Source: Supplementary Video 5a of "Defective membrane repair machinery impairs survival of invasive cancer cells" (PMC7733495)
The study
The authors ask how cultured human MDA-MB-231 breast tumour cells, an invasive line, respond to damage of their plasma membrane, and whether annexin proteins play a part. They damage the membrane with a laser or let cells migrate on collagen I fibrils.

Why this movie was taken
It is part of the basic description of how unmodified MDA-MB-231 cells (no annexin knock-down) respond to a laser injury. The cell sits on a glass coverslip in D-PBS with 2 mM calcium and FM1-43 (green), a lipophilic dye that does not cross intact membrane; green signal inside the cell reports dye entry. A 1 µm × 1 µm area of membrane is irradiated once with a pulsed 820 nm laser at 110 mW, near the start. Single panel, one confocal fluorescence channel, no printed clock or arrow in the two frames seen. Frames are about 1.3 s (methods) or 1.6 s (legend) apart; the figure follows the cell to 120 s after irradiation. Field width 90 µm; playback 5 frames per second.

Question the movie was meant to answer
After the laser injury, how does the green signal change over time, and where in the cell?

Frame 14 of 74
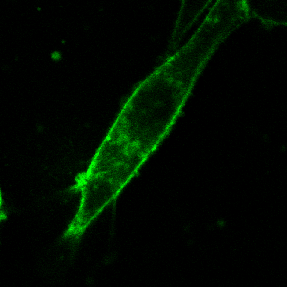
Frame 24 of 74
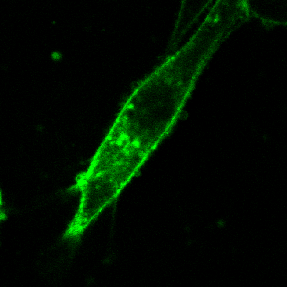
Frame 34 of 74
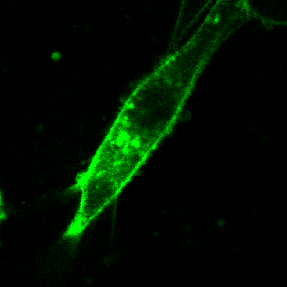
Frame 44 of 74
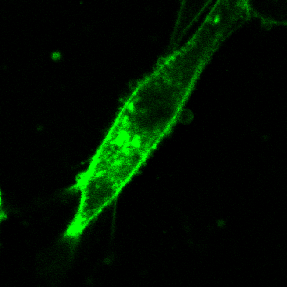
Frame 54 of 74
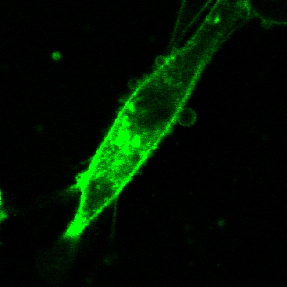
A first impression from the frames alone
One distant bleb widens at a nearly constant rate to the end, with no slowing or retraction. Seen: the bleb is about 2, 3, 4, 5, 6, 7 and nearly 8 µm wide at frames 14, 24, 34, 44, 54, 64 and 74, stays round and keeps one attachment site. Established: ordinary blebs expand within seconds, slow down, then retract as the actin cortex reforms. Calculated from these widths: a steady rise in diameter means membrane area is added ever faster and volume faster still, reaching about 200 µm² and 270 µm³ if it is a sphere. Inference: lipid and fluid supply do not limit growth and cortex rebuilding has failed, perhaps because calcium or ion entry makes the cell swell while ezrin links or PIP2 are lost. If so, this bleb is a better gauge than the dye of whether the cell has regained ion balance.

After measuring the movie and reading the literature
One bleb kept growing on an unrepaired cell
In one laser-wounded breast tumour cell that the source paper's figure labels as unrepaired, one round membrane bulge about 33 µm from the wound grew until filming stopped without shrinking, a behaviour already described for other leaky, dying cells.

What could not be tested comes first. No calcium, actin or volume signal exists here, and there is one unsealed and one sealed cell. Any link between bleb growth and failed repair is inference.

What is seen is one cell with one striking bleb. After the laser wound on the left flank, a small round bulge appears on the opposite flank by frames 12-14 and enlarges to the last frame without retracting. The image hardly drifts and the bleb's centre moves outward as far as its radius grows. A bleb of fixed size moving into focus fits badly at frames 38-68, though the earliest frames alone would not exclude it. Of three measured blebs on this cell, one shows this sustained fast growth; two on the other flank grow slowly late on.

The stated numbers need correcting. The figure's scale bars put the field at about 68-70 µm, not 90, so the bleb ends at 5.6 µm, about 97 µm² and 90 µm³. A straight line describes growth well, but local rates vary by 30-40% and growth slows slightly after frame 55. The plane cuts the bleb off-centre. After modelling that, true diameter still rises about threefold, roughly linearly in four of six settings, so rising area gain may be real but is not firmly measured.

The movie label also appears wrong. Video 5a is described as the resealing cell, but Fig. 4b shows this cell, bleb included, as 'no repair', and its dye gain is 67.6 units against 16.2 in the other movie.

The best reading is a necrotic-type bleb on a cell that stayed leaky, about 65%. Several results count against a tidy story: flank positions show no uniform swelling; an uninjured neighbour in the other movie forms a bleb too, though it soon stops; and two unrepaired knock-down cells in Fig. 7 show none like it. Failed cortex rebuilding, ezrin or PIP2 loss and the 'better gauge than dye' idea remain untested.

The passages read do not discuss these blebs; Fig. 4b shows this one unmarked. Fig. 6 adds nothing, and the Suppl. Fig. 6 image could not be opened. Constant-rate, non-retracting blebs on permeabilised cells are already published. What is left is a single remote example after a point laser wound, worth counting in many sealed and unsealed cells.

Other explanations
1. Fixed-size bleb moving into focus: about 3%. Against: fixed-size fits fail at frames 38-68 and the centre shifts with the radius. Early frames alone would not exclude it.
2. Ordinary pressure bleb not yet retracted at the end: about 20%. For: slight late slowing, record ends at about 120 s. Against: over 60 frames, about 80-110 s, of growth, long for an ordinary bleb (established knowledge).
3. Light, dye, cold buffer or culture effect unrelated to the wound: about 12%. For: 1 uninjured neighbour forms a bleb during filming. Against: that bleb stops early, slopes -0.01 to -0.04 px/frame late.
4. Extra membrane from exocytosis feeding the bleb: cannot be separated from the main reading; no marker.

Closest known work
PMC6733836 (opened in part) is nearest: silver ions make U251 glioma cells permeable to Ca2+ and Na+ and give irreversible blebs with 'a constant growth rate', about 200 µm² by 45 min; it also cites 'constant rate growth' of necrotic blebs with blocked retraction in peroxide-treated HeLa cells. Same: continuous non-retracting growth on leaky cells. Differs: chemical injury, many cells, tens of minutes. Left as new: one remote bleb timed after a point laser wound.
PMC3720895 (opened in part): electropermeabilised cells swell and form necrotic blebs; sucrose blocks swelling.
PMC10719157 (opened in part): same laser assay; large bleb at the damage site after shear, not remote.
PMC12338662 (opened in part): FM1-43 imaging of blebbing after ionomycin or histones; no growth-rate passage seen.
PMC7817837 (abstract only): raised calcium in expanding blebs.

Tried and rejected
Constant-size bleb: rejected at frames 38-68, only weakly tested at 20-26. My earlier suggestion that accelerating area and volume gain is largely optical: not supported in 4 of 6 model settings, where corrected diameter is still roughly linear. Saturating fit: no finite time constant over the full record. Ring fit failed on the main bleb at frames 13-16. Tracks of the left-flank blebs and of the early neighbour bleb are unreliable, so only late slopes are used. Suppl. Fig. 6 image could not be opened.

